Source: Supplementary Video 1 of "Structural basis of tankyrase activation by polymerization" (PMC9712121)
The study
The authors study how human tankyrase 2 (TNKS2) polymerises through its SAM domain and how contacts between SAM and catalytic PARP domains matter, using structure-guided mutants.

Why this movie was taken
It compares single-molecule mass photometry recordings of purified His6-MBP-TNKS2 SAM-PARP proteins on glass; there are no cells. Ten labelled panels (two rows of five) are crops of ratiometric movies. Top: wild type (WT); G1032W (catalytically inactive); G1032W Y920A (also breaks SAM head-to-tail contacts); H1048A (D-loop); R896D (SAM contact between protofilaments). Bottom: combined mutations in the PARP:PARP head, tail, or head+tail interfaces, and in the SAM:PARP interface on its SAM or PARP side. Red asterisks mark three variants. Label-free: a spot with a black centre is a binding event, a white centre an unbinding event. Protein was 50 nM (10 nM for G1032W Y920A). The full instrument field was 10 × 10 µm, at an effective 90.6 frames per second; crop size, playback speed and scale bar are not given.

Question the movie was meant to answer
How do molecules of each variant bind to and unbind from the glass, and do the variants differ?

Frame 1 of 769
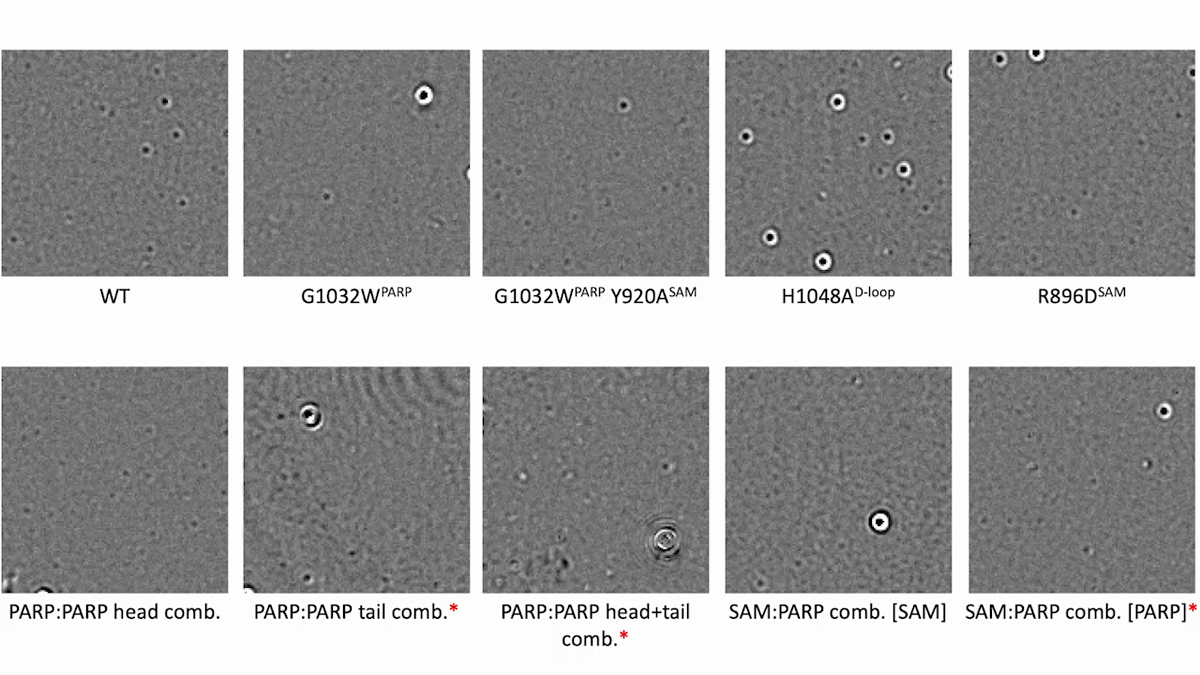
Tankyrase 2 polymerises when SAM domains stack head to tail into a helical filament, which carries the catalytic PARP domains that attach ADP-ribose chains to proteins. Contacts between PARP domains, between SAM and PARP, and between protofilaments probably help hold the filament together and support catalysis. Here each purified SAM-PARP unit, roughly 75 kDa with its MBP tag by my estimate, diffuses in buffer and sticks to bare glass. Because the ratiometric signal shows only recent changes and its strength scales with mass, a monomer landing should give a faint dark-centred spot and an oligomer a stronger one. The mutants test which contacts let heavier assemblies form.

Already, WT molecules are landing as several modest dark spots. H1048A delivers many strong, ringed landings, suggesting heavier particles, and G1032W and the SAM-side SAM:PARP mutant each show a prominent one. G1032W Y920A, with its SAM stacking broken, shows one clear modest landing, but at five-fold lower protein its event count is not comparable. In the head+tail mutant, small white-centred spots mark molecules leaving the glass. The large, multi-ringed objects in the tail and head+tail mutants are probably aggregates or other large particles rather than ordered filaments. One instant cannot rank the variants.

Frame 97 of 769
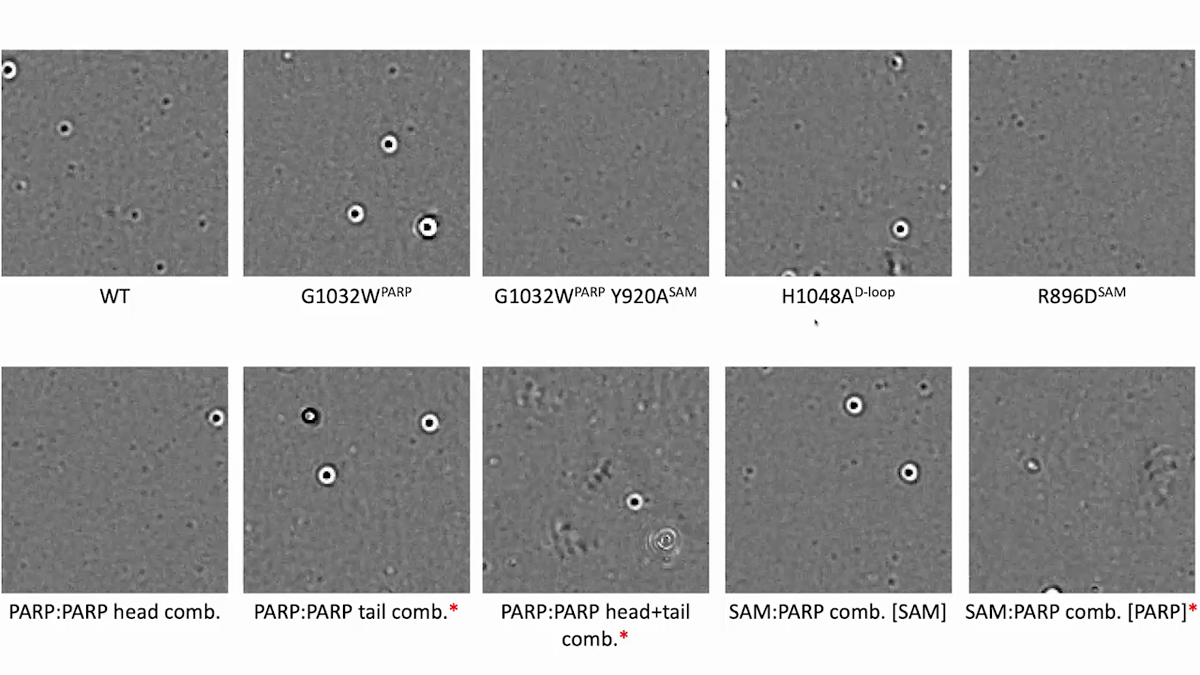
Landing is a continuing, random process in every variant: oligomers and smaller units reach the glass at new positions, and each spot fades from the ratiometric signal once the molecule stays put, so fading does not mean release. WT now delivers strong ringed landings too, as do R896D and the head mutant, so the first note's contrast between modest WT and heavy H1048A partly reflected a single instant. H1048A still receives the most.

G1032W Y920A lands often, but nearly always as faint dark spots of one uniform strength, probably single units. Its few strong landings could be assemblies held by other contacts, or aggregates.

Release is common in the tail, head+tail and PARP-side mutants, the asterisked ones. Small white-centred spots there are more than half as frequent as dark ones, against about a quarter or less elsewhere. The tail mutant's fixed object keeps switching between dark- and white-centred, which fits repeated unbinding and rebinding at one site or a wobbling attached particle; one WT site switches too. In R896D, a mottled patch gives way to a close strong pair, probably large material touching down. Mottling also visits H1048A, head+tail and the PARP-side mutant.

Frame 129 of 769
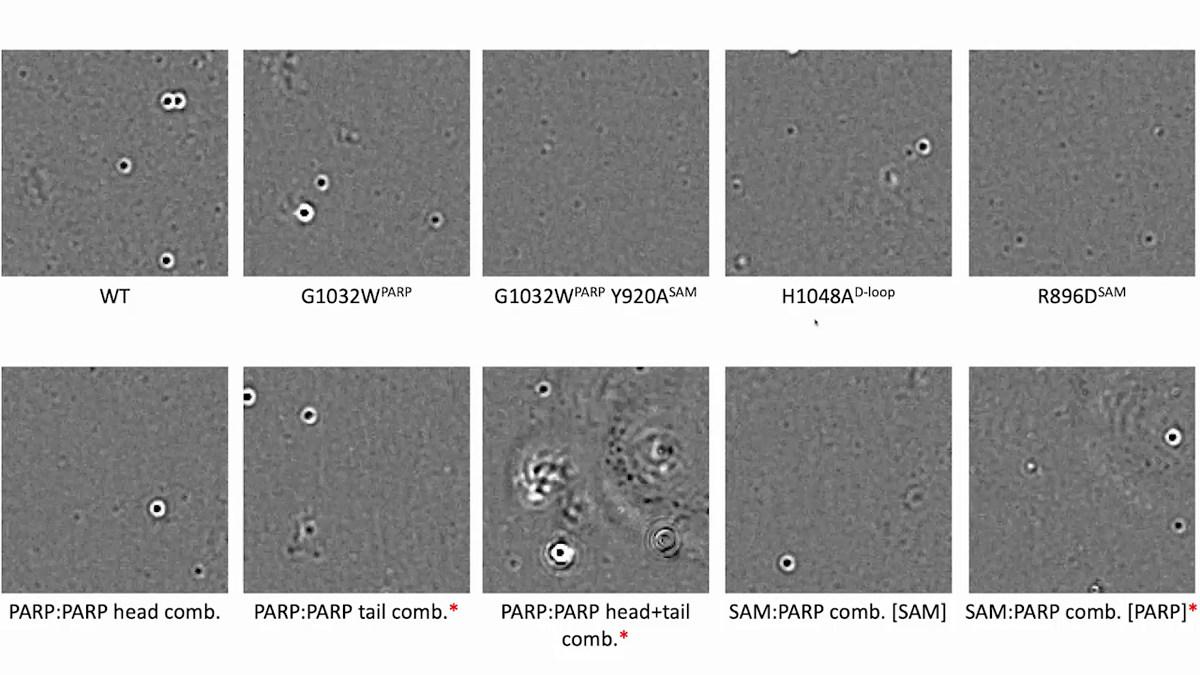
Oligomer arrival stays irregular. WT shows mostly modest landings for most of the interval, then several strong ones, including two side by side. One of these sits exactly where a particle had been switching between dark- and white-centred, so the pair may be that particle shifting rather than two independent arrivals. R896D and the SAM-side mutant each deliver a cluster of strong landings and then quieten, whereas H1048A sustains several at a time until late. G1032W Y920A gives mostly faint landings and one stronger one, which fits loss of SAM stacking.

The head+tail mutant changes most. A swath of small white-centred spots appears, followed by large rings and mottling with dark spots nearby, plus very strong landings. The PARP-side mutant shows a weaker version, with an arc of small white-centred spots giving way to ripples and dark spots. Large aggregates probably drift close to the glass, and their scattered light may unmask molecules already bound there. Some white-centred spots may therefore not be true release, though they also occur away from such material.

The tail mutant's fixed particle still switches contrast, by wobbling or by repeated unbinding and rebinding.

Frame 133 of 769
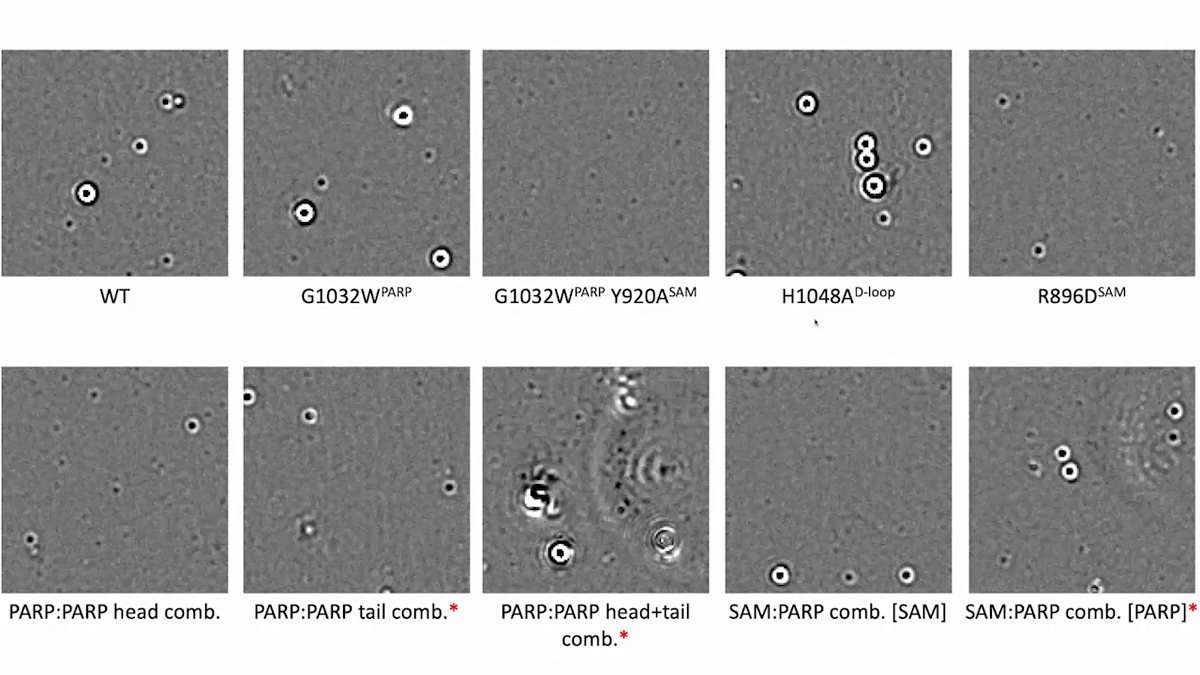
Several variants receive a burst of heavy particles, which still looks like random diffusion to the glass. H1048A changes most. At least four strong landings arrive in quick succession, three of them close together beside a pale, mottled patch. They could be pieces of one large assembly attaching at several points, or separate oligomers landing nearby. Either way, disturbing the D-loop does not prevent heavy assemblies.

G1032W gains two strong landings and WT gains one, so losing catalytic activity does not stop heavy particles forming. In WT's close pair, the left spot fades as the right one strengthens, and then the left returns dark while the right turns white-centred. That is what one particle hopping to the right and back would give. The SAM-side mutant gains new landings, and the PARP-side mutant gains a close pair. R896D and the head mutant now show only modest spots, while G1032W Y920A shows only faint ones.

In the head+tail mutant, dark spots around the large ringed object weaken and return together. That supports scattered light modulating molecules already bound, since independent landings would not synchronise. Its neighbouring mottled particle swings in contrast in place, probably a loosely attached aggregate.

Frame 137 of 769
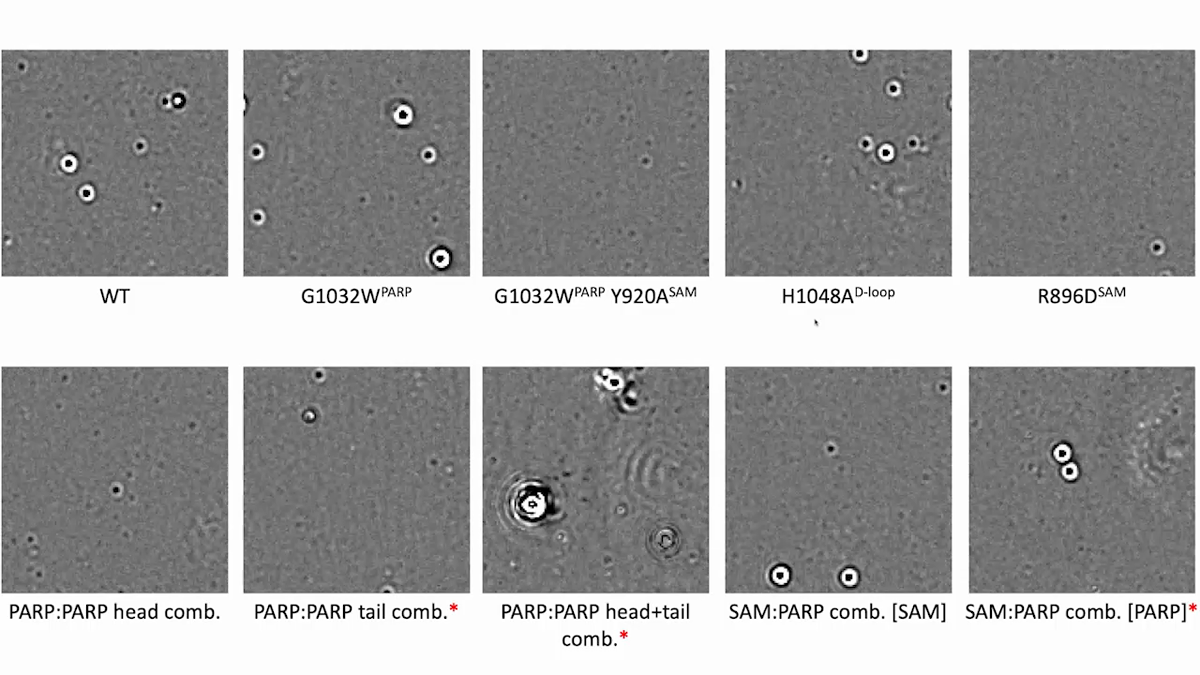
H1048A's clustered heavy particles drop out of the signal together, with no white-centred spots in their place, so they probably stayed bound after landing at nearly the same time. Fresh landings follow, one strong one close to the vanished cluster, and mottling returns beside it. That fits a large assembly near the glass, but does not prove it.

G1032W gains three modest landings and keeps two strong ones, and WT gains one, so heavy particles still reach the glass without catalytic activity. In WT's close pair, the right spot stays white-centred while the left stays dark, as expected for a particle that has moved from one position to the other. Spots that strengthen in place, such as the SAM-side mutant's middle one and the PARP-side pair, are probably passing through the peak of the ratiometric response rather than growing by adding subunits. R896D and the head mutant show only modest spots.

In the head+tail mutant, the mottled aggregate becomes a concentric ringed object, probably by shifting or settling against the glass. The nearby pale swath and dark spots fade together, again favouring modulation by scattered light, although molecules landing together would also fade together.

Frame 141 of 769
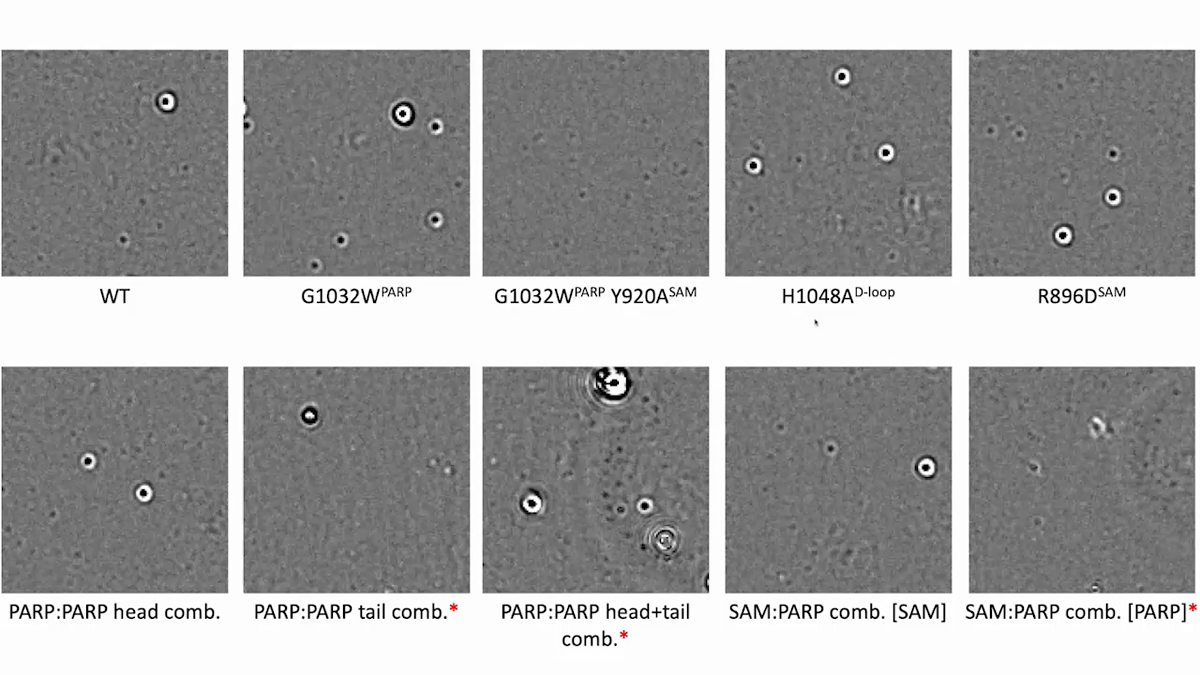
Oligomer arrivals now shift between variants, as random diffusion to the glass predicts. R896D gains two strong landings and some fainter ones, and the head mutant gains two strong ones, so their earlier modest spots reflected chance timing, not an inability to form heavy particles. H1048A loses most of its earlier landings but gains two.

In WT, the dark member of the close pair strengthens as its white-centred neighbour fades. The white centre marks material leaving that position, so the pair probably records one particle shifting back to its earlier site, although a fresh arrival may add to the strengthened spot. The SAM-side mutant's middle spot rises and then weakens in place, supporting the ratiometric peak over growth. The PARP-side pair vanishes without white-centred spots at its positions, so both particles probably stayed bound.

In the head+tail mutant, many small dark spots emerge together in an arc, while one large ringed object shrinks to a compact spot and another grows. Synchrony again favours scattered light from moving aggregates unmasking bound molecules, though a shower of small landings remains possible. G1032W Y920A shows only faint landings.

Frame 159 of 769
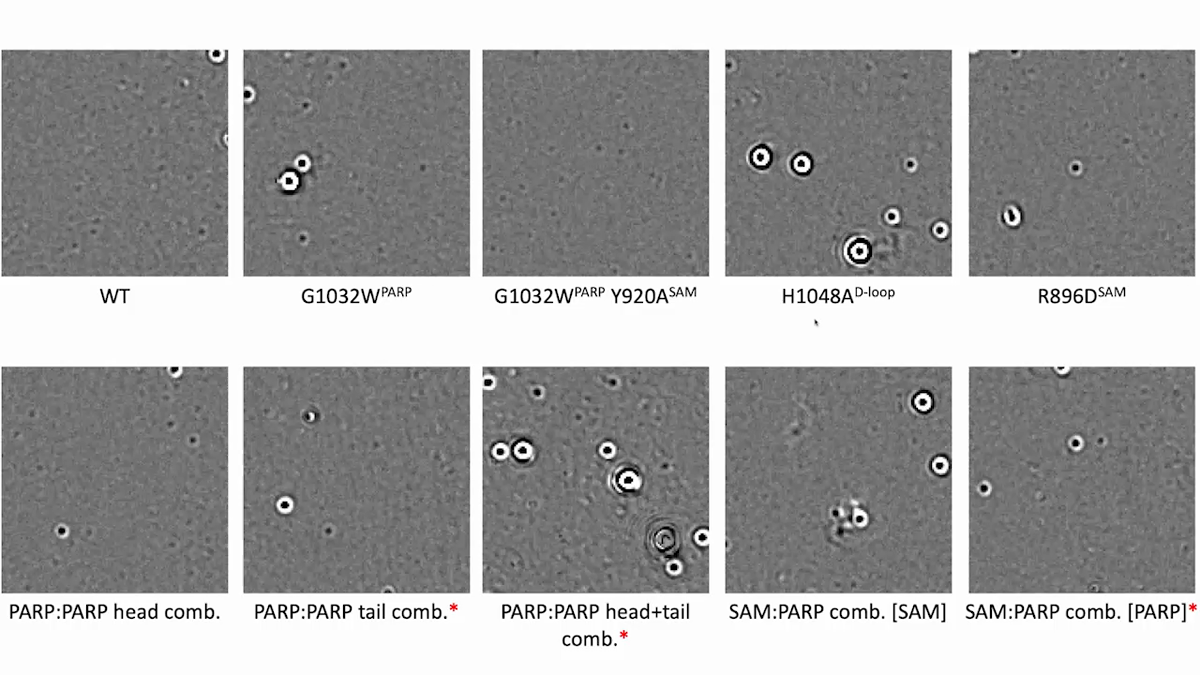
Heavy particles often seem to hover or skim the glass before they attach. In the PARP-side mutant, G1032W and the head+tail mutant, a mottled patch is followed by strong dark-centred landings at or close to the same place. This strengthens the earlier reading of mottling as large material moving near the surface, although separate arrivals could coincide.

Attachment is not always firm. In the SAM-side mutant, a strong landing gives way to a smaller white-centred spot at the same position, suggesting partial release or a shift. A close pair then lands nearby, and one member breaks into mottling. R896D, briefly almost empty, regains landings, one with a distorted centre that is probably a moving particle or two unresolved ones.

In the head+tail mutant, the arc of dark spots fades as the large ringed object disappears, again favouring scattered-light modulation. After a lull, several heavy particles land almost together. H1048A sustains repeated strong arrivals, WT quietens after several, and G1032W Y920A shows only faint landings, probably single units.

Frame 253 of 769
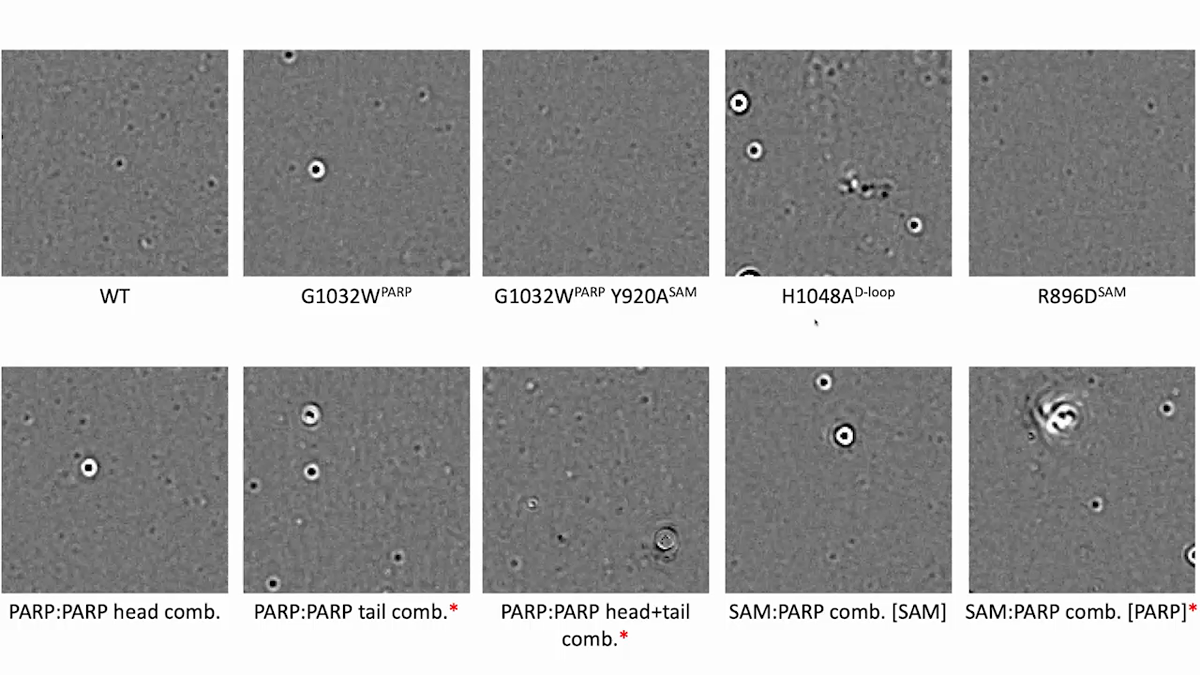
Large material, rather than single molecules, dominates the changes here. In the PARP-side mutant, a mottled dark-centred object appears late, and a swirling, mostly white-centred one then lies about a quarter of the field away. One aggregate probably drifted along the glass, or two came near in succession. In WT and the head mutant, small mottled patches are followed by strong landings at nearly the same place, so heavy particles hover before attaching there too.

G1032W Y920A gives a clear release. One strongly ringed particle lands, fades, and then leaves a white-centred spot at the same position, so at least part of it came off or moved. Most of its other landings stay faint.

H1048A now shows a short chain of dark and pale spots, perhaps an elongated assembly touching down or the trail of a moving particle; its shape alone does not prove a filament. In the tail mutant, a large ringed particle appears and then leaves the signal, while its fixed particle keeps fluctuating.

WT and R896D each deliver strong landings and then quieten, whereas H1048A keeps receiving particles throughout. The head+tail mutant loses its crowd of heavy landings, but its ringed object stays, supporting a stuck, wobbling particle.

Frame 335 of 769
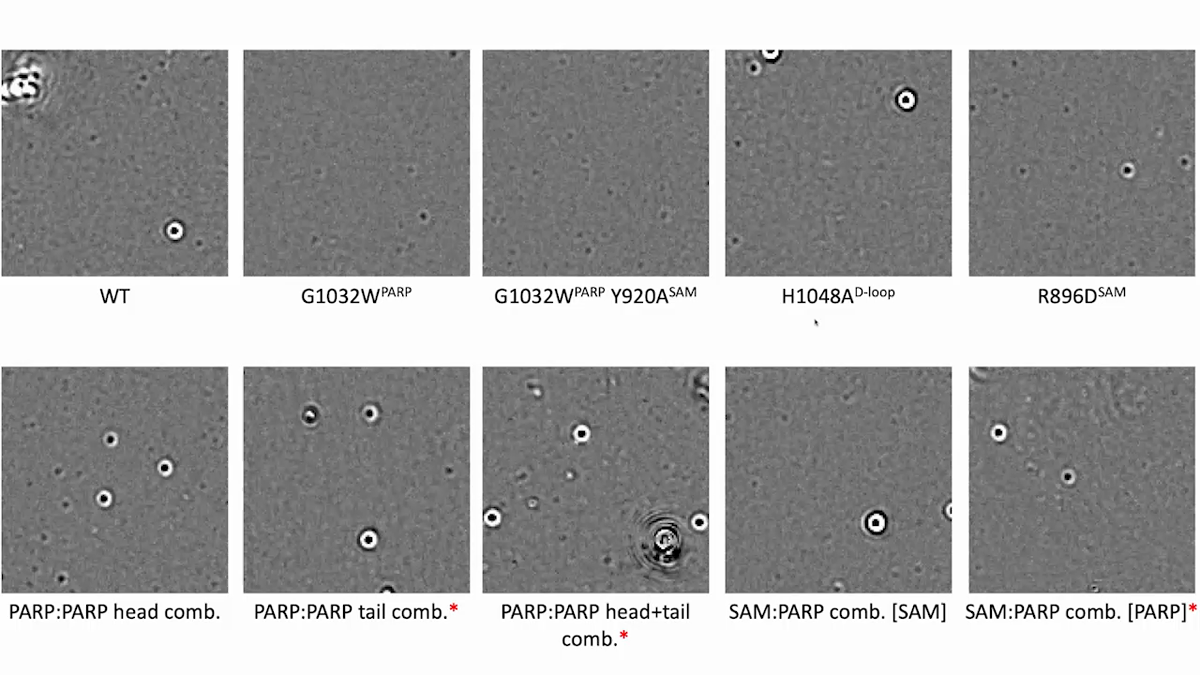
Large assemblies drift up to the glass and away again, and WT now shows this on a large scale. In WT, faint ripples near one edge give way to mottling and then a bright, many-spotted object in the corner, probably an aggregate nearing the surface. Such material is therefore not peculiar to the mutants, and its presence cannot by itself indicate broken contacts.

In the PARP-side mutant, the swirling object lingers, shifts slightly, and turns from mostly white- to dark-centred before dissolving into faint ripples. This favours one mobile aggregate whose contrast depends on height or motion, rather than repeated binding and release.

The SAM-side mutant receives a shower of strong landings, falls almost silent, then gains another strong one. A single random process could produce such clustering, but a fragmenting assembly could too. G1032W similarly peaks and empties, and one of its strong landings follows a mottled patch at the same place. G1032W Y920A keeps landing as faint spots, apart from one strong landing at its edge. The head+tail mutant's stuck particle regains strong rings in place, again fitting wobble.

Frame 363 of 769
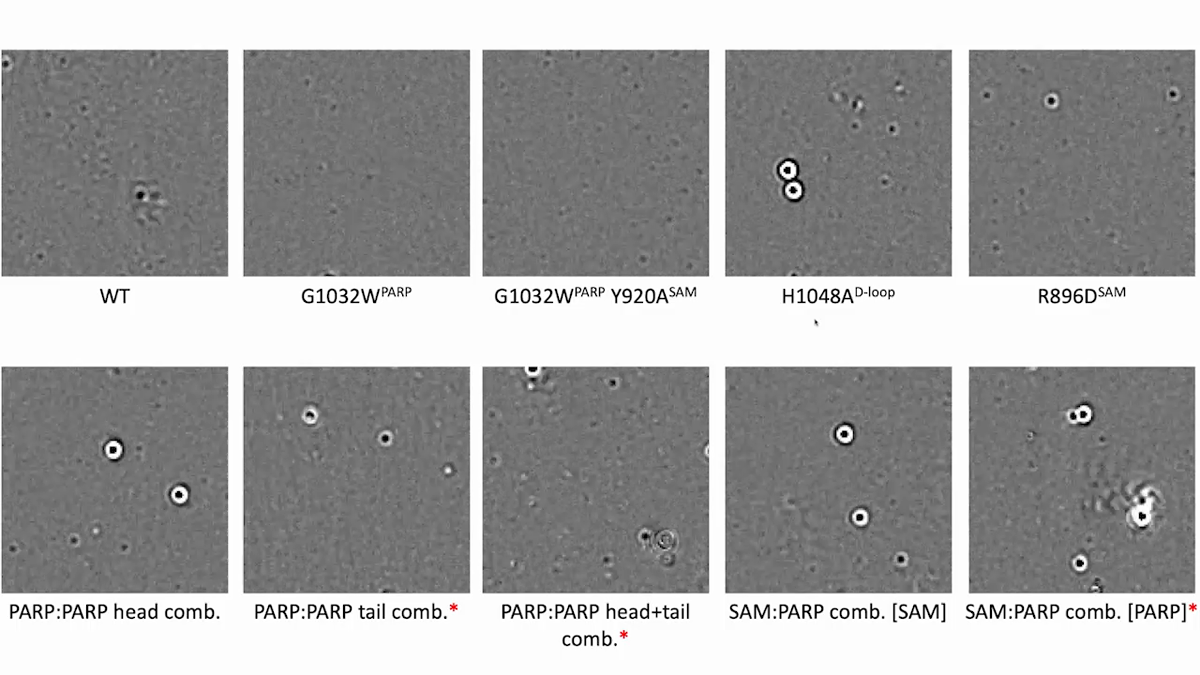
Large WT material leaves the glass region as another piece arrives. The corner aggregate becomes more compact and dark-centred, weakens to ripples and disappears, which fits drifting away, although settling motionless would also silence it. Strong single landings follow, and a mottled patch with a dark spot then emerges elsewhere in WT.

G1032W gives the clearest sequence. After several landings, a mottled patch appears and a strong dark-centred landing follows at nearly the same place, supporting heavy particles hovering before they attach. The variant then falls silent. In the PARP-side mutant, faint mottling grows into a bright object that shifts sideways and gains dark centres, probably an aggregate approaching the glass.

H1048A again sustains several strong arrivals and ends with a tight pair. The head and SAM-side mutants quieten before new strong landings, while R896D shows mostly modest ones. G1032W Y920A receives only faint landings, consistent with broken SAM stacking, though dilution to 10 nM would also favour single units. The fixed particles in the tail and head+tail mutants keep fluctuating in place.

